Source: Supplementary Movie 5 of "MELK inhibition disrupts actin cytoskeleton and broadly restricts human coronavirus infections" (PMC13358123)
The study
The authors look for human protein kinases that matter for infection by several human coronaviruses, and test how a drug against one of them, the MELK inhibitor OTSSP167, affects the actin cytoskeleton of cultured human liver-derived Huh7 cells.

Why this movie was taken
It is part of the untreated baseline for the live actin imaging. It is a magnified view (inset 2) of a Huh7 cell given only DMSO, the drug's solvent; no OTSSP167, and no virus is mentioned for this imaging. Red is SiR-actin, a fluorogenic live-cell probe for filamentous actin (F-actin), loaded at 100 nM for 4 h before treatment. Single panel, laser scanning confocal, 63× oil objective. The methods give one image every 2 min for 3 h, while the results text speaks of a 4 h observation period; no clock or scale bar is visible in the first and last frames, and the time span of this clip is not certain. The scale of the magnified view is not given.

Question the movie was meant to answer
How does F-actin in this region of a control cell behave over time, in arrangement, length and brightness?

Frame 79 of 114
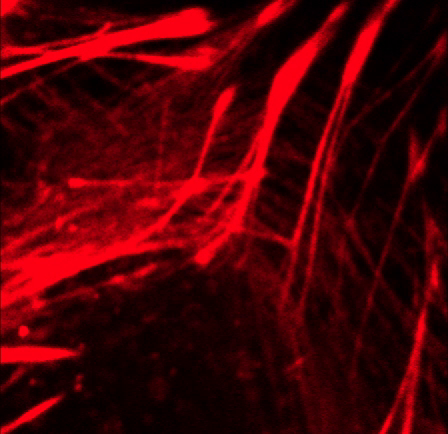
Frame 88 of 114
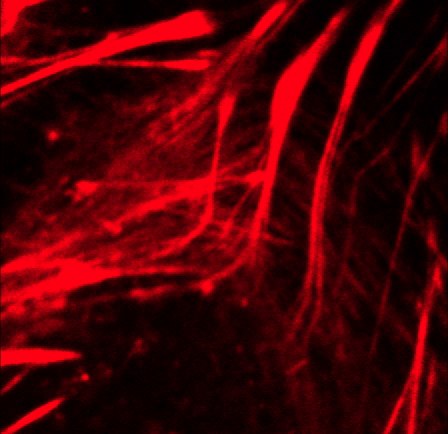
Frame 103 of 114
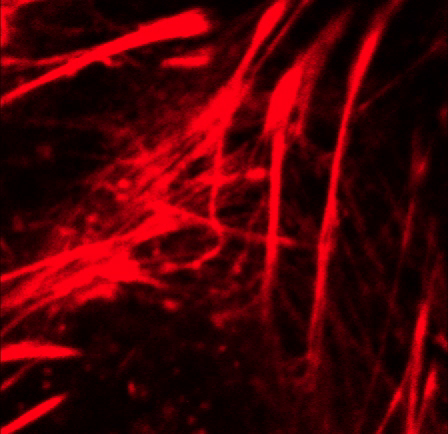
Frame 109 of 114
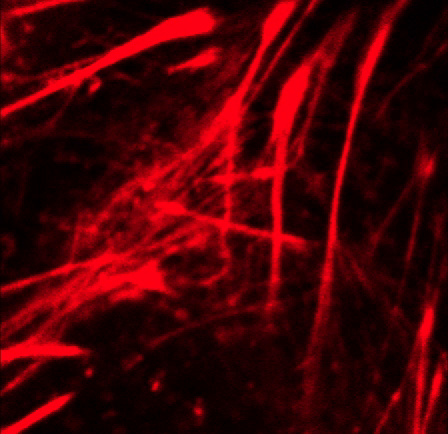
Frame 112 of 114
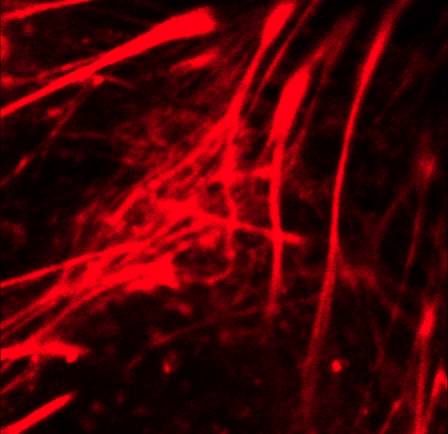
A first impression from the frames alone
The stub of a lost transverse strand may become the outer end of a new stress-fibre-like cable. Seen: a transverse strand spans the two bundles at frames 79-83. By frame 86 only a short stub remains beside the oblique bundle. From frame 88 a straight strand ends at nearly the same place, and it thickens into the late transverse cable by frames 102-112. Its outer tip stays almost still while the bundles around it swing and the inner network is remodelled. The tip reaches no visible fibre. Inference: an arc remnant may be captured by a substrate contact, or may keep crosslinkers and myosin, and so seed a fibre at right angles to the existing bundles. The notes treat the lost strand and the new cable as separate events. Overlap at different heights, or an unrelated fibre arising at the same place, would look similar.

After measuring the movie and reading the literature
Stranded actin strand brightens into a crosswise cable
In one untreated liver-derived cell, a thin actin strand lying between two thick bundles stayed in place when one bundle moved away, dimmed, and then brightened over 40 minutes into a straight cable with an almost motionless outer end.

Cells build stress fibres partly by recycling older actin bundles. This movie of an untreated Huh7 cell may show one such conversion. It is one event in one cell, and its mechanism cannot be tested here: there is no adhesion or myosin label, and only one plane.

The first reader's observation holds, with one change: the strand was never lost. The clip has 38 distinct images, each shown three times and about half blended. I measured in its parent, Supplementary Movie 1, with 46 images 4 min apart.

At 120-132 min a thin strand spans from the oblique bundle to the nearer arm of the forked bundle. By 136 min that arm has moved from x = 289 to 306, and the strand's end has not followed. The outer part stays detectable in 16 of 16 images from 120 to 180 min, with contrast of at least 38 against at most 29 on 96 shifted lines. After drift correction the ridge moves about 0.24 um in 48 min. The tip lies at x = 290-300 in 9 of 12 images after release; three read further out.

Some measurements weaken the story. Contrast halves at release, from 87 to 43, before rising to 147, so the gain is 3.5-fold from the dip but only 1.7-fold from before it. A swap of fibres could hide in that dip. Width is too noisy to show thickening; the change is brightening. Staying in place is not unique either: 39 of 200 other ridge points in the field and 12 of 169 in the inset also persist, though 0 of 4 in the gap do. Persisting with a rise of at least 1.75-fold is rarer, 9 of 200 and 1 of 169. General probe loading is not the cause: the field mean is flat, and persistent points elsewhere have a median ratio of 0.81.

The best reading is one structure throughout (0.85), its tip probably held by an adhesion (0.6, inferred). Growth from an adhesion at the tip, or mere overlap with the fork, remain open. The authors' own tracing shows a branch joined to the fork, then a stub, then the cross-fibre.

The paper reports only a rise of F-actin in this inset; Fig. 4d jumps from 60 to 180 min, and Supplementary Fig. 7 shows fixed cells. The biology is of a known kind: arcs are precursors of stress fibres, and new fibres can take over an adhesion left by an earlier one. What remains new is one example of a strand outlasting its neighbour and then being reinforced. I saw no second case, by eye, in two other movies or two neighbouring cells. Paxillin and myosin imaging in many cells would decide it.

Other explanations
1. Unrelated fibre arising in the same place (0.12). For: the dip to 43-53 at 140-144 min, and 4-min sampling. Against: never lost in 16 of 16 images, same position and slope, shifted lines at most 29.

2. New dorsal fibre growing from an adhesion at the tip, using the old strand's site (0.25). For: a single peripheral end, and a dip followed by a 3.5-fold rise. Against: the outer segment is already at about full length at release and brightens in place. It overlaps with the best explanation, and one colour cannot separate them.

3. Strand and fork only overlapped, never joined (0.3). For: single plane, and the oblique bundle crosses the strand without dragging it. Against: the strand ends at the fork at 124-132 min, and the authors' tracing joins them at Movie 6 frame 160, though the tracing is also a 2D reading. This changes 'abandoned by its partner' to 'uncovered', not the continuity.

4. Artefact (0.03). Triplicated and blended images and stage drift are real, and explain the doubled look at frames 82-84 and the final tip shift. Probe loading or a global brightness change is not supported: field mean flat, median ratio of 76 persistent points 0.81. A local focus change could still contribute to the dip and rise.

5. Physical tear of the strand (0.2): not resolved at 4 min.

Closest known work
NEAREST: PMC7877910 (opened; Lehtimaki 2021, U2OS and MEF). Same: a new bundle may engage an adhesion left when an earlier fibre disassembles, and one end may join a mesh of existing actomyosin. Different: its fibres arise de novo from the ventral cortex; here a visible strand persists.

PMC4714978 (opened; Tojkander 2015, U2OS). Same: transverse arcs are precursors that become thick ventral stress fibres, and adhesions at arc ends elongate. Different: arcs fuse during centripetal flow; here one strand stops and brightens in place.

LEFT AS NEW: one example, in Huh7, of a strand that outlasts separation from one neighbouring bundle and is then reinforced in place.

PMC3718327 (opening only): review of stress fibre subtypes. Stress fibre splitting (Young and Higgs 2018) is known only as cited in PMC7877910. A search for retained fragments that regrow found no match.

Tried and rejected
Timing from the clip: rejected, images tripled and partly blended.

Late tip elongation: rejected as about 7 px of stage drift. Drift from three single patches was too noisy near moving fibres; replaced by the median of 33 patches.

Widening of the cable: my first draft compared 0.50 with 0.69 um, but the full series is noisy and does not show it clearly; claim withdrawn. The 1.11 um value at 128 min includes the fork.

Tip count of 11 of 13: miscounted, now 9 of 12 at x 290-300 after release.

Probe loading as the cause of brightening: tested, not supported.

Persistence as special in itself: weakened by the base rate, 39 of 200 and 12 of 169.

Saturated kymograph along the cable: not usable.

Other cells, inset 1 and OTSSP167: by eye only, no clear repeat.

